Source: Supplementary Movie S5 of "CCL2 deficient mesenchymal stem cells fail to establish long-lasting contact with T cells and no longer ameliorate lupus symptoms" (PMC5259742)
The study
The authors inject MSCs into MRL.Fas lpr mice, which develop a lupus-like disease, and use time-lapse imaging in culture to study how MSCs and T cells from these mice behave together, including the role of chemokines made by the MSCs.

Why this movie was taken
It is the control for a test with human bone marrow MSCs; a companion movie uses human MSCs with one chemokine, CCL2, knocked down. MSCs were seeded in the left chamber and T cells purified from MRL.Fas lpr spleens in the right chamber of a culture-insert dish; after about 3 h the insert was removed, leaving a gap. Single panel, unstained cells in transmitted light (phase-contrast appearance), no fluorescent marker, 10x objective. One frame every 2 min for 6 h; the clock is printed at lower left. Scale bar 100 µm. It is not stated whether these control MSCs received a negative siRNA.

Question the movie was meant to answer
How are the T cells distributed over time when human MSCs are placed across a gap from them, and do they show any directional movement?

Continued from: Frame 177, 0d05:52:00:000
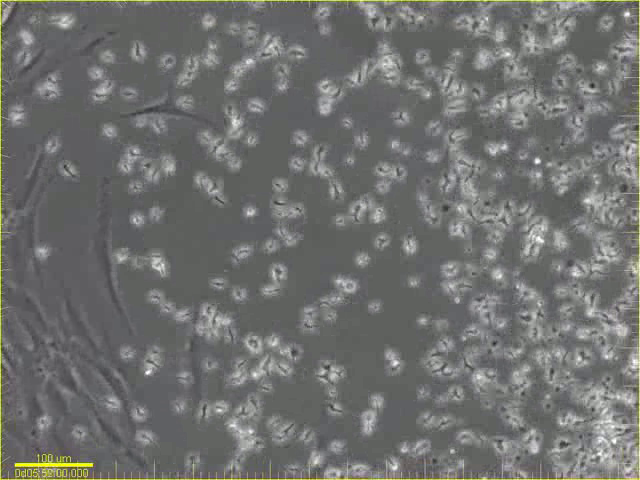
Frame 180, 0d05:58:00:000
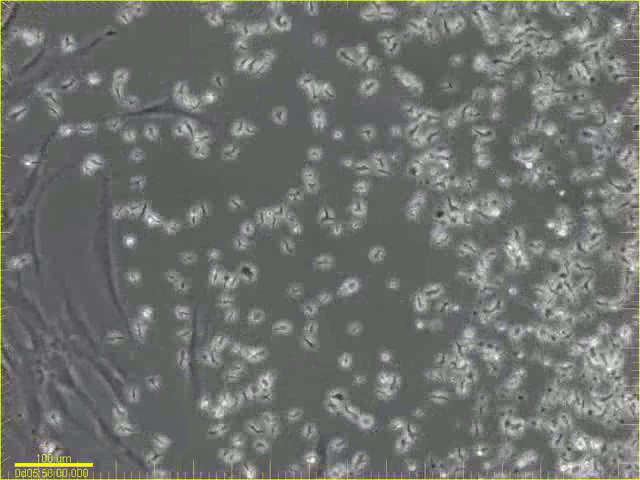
The T cells keep trading meeting places, and the crowded side draws back into clumps with bare patches between them, so its loosening by 352 min was reshuffling more than a sustained advance. The clump at the upper end of the faint spread cell, the longest-lived of late, comes apart from 354 min, leaving a few cells along its flanks. T cells meanwhile string along the main group's outermost spindle again, about six by 358 min, and a loose row bridges the space between the separate MSC's far end and the group. Brief adhesion, short-range cues or collisions could produce these shifting contacts.

The separate MSC slims, and its third process is hard to see by 358 min, probably withdrawn, though T cells crowd that spot.

Near six hours, T cells have reached and touched the MSCs, but density still falls from their own side. That shows net dispersal with reversible contacts; a weak CCL2 bias would need tracked paths and the knockdown comparison.

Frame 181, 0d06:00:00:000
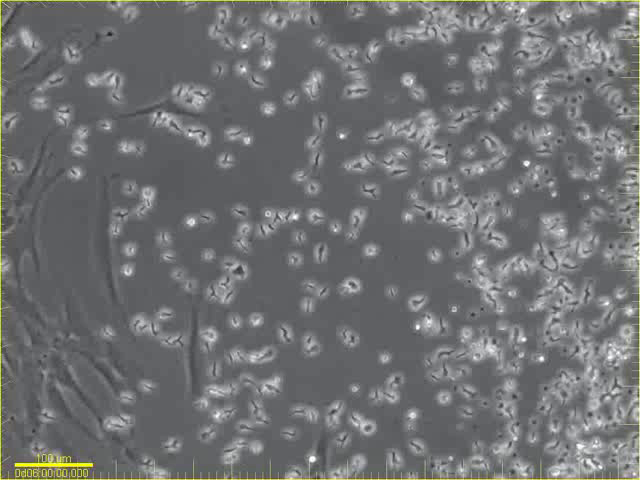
The T cells end the recording still exchanging partners. On the separate MSC they tighten into a group of about four above the gap-facing tip and a row of about four along the opposite flank, while the row that bridged its far end to the main group breaks into scattered pairs. The faint spread cell loses the T cells along its group-facing side, and a loose chain of about four now lies between it and the main group's outermost spindle, probably including some of them. That spindle keeps a few neighbours along its border. Such turnover within 2 min suits brief adhesion and collision between motile cells.

The crowded side reshuffles but stays densest; its sharper cell outlines here reflect image compression, not a shape response.

After six hours, T cells have crossed the gap and repeatedly touched the MSCs without accumulating strongly there. That shows net dispersal, with a weak CCL2-dependent bias neither demonstrated nor excluded.

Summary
Human MSCs, slow adherent stromal cells, face fast amoeboid T cells across a cell-free gap. At 0 min the T cells lie crowded on their own side, roughly 350 µm from the nearest MSC spindles. By about 38 min the leaders have crossed, at roughly 10 µm/min, and the gap fills. The half nearer the MSCs holds about 40 cells at 188 min, 65 to 70 at 248 min and 75 at 290 min, pauses from about 298 to 324 min, then climbs by about a fifth to a quarter, to roughly 95 by 360 min. More cells enter from beyond the field, so the T-cell side stays densest, and some T cells divide. T cells touch MSCs, crawl along them and leave; gatherings at the separate MSC or the outermost spindle form and dissolve within minutes (302 to 304 min, 334 to 346 min). MSCs meanwhile extend and retract processes, and one appears to divide around 200 to 220 min. By 360 min the populations overlap, probably through random motility down a density gradient, with any chemokine bias weak.

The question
The movie answers this partly. T-cell distribution is clear: the gap is empty beside the MSCs at 0 min, sparsely filled at 188 min, and well populated up to the MSC border by 296 to 360 min, with density still falling from the T-cell side. The population therefore has net movement toward the MSCs. Individual directional movement is not established. Cells step at 6 to 7 µm/min, with a net component toward the MSCs of only about 1 µm/min in mid-gap; beside the MSCs it is about 0.5 µm/min or less, no larger than the sideways component. Cells also turn back, and contacts do not build up steadily (nine along the main group at 226 min, five at 248 min). Persistent random movement out of a crowded source would look similar. Chemotaxis, or a role for CCL2, needs full cell tracks, an MSC-free gap and the knockdown companion.

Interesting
First, T cells crawl along MSC bodies and borders, as in the roughly 180 µm run inside the group by 138 min and the edge crawl by 296 min. This suggests contact guidance by aligned cells or matrix. I am fairly confident of the behaviour, less of the cause. Aligned decellularised matrix, or blocking T-cell integrins, would test it.

Second, several T cells stop, stay smooth and round for about 15 to 20 min, then become two: in the gap by 148 min, at the tip of an MSC process by 162 min, probably among the spindles by 220 min, and three more between 254 and 266 min. I am confident that they divide. Some long stays on MSCs are therefore probably mitosis, which would mislead a count of contacts. A DNA or cell-cycle reporter, with T cells from non-lupus mice, would test this and any link to disease.

Third, MSCs also enter the gap: a spread cell ahead of the main group is a distinct spindle by 360 min, and the separate MSC lies farther forward than at 0 min. This could be ordinary wound-like migration or a response to T cells; I am moderately sure of the advance only. Tracking labelled MSCs with and without T cells would separate these.

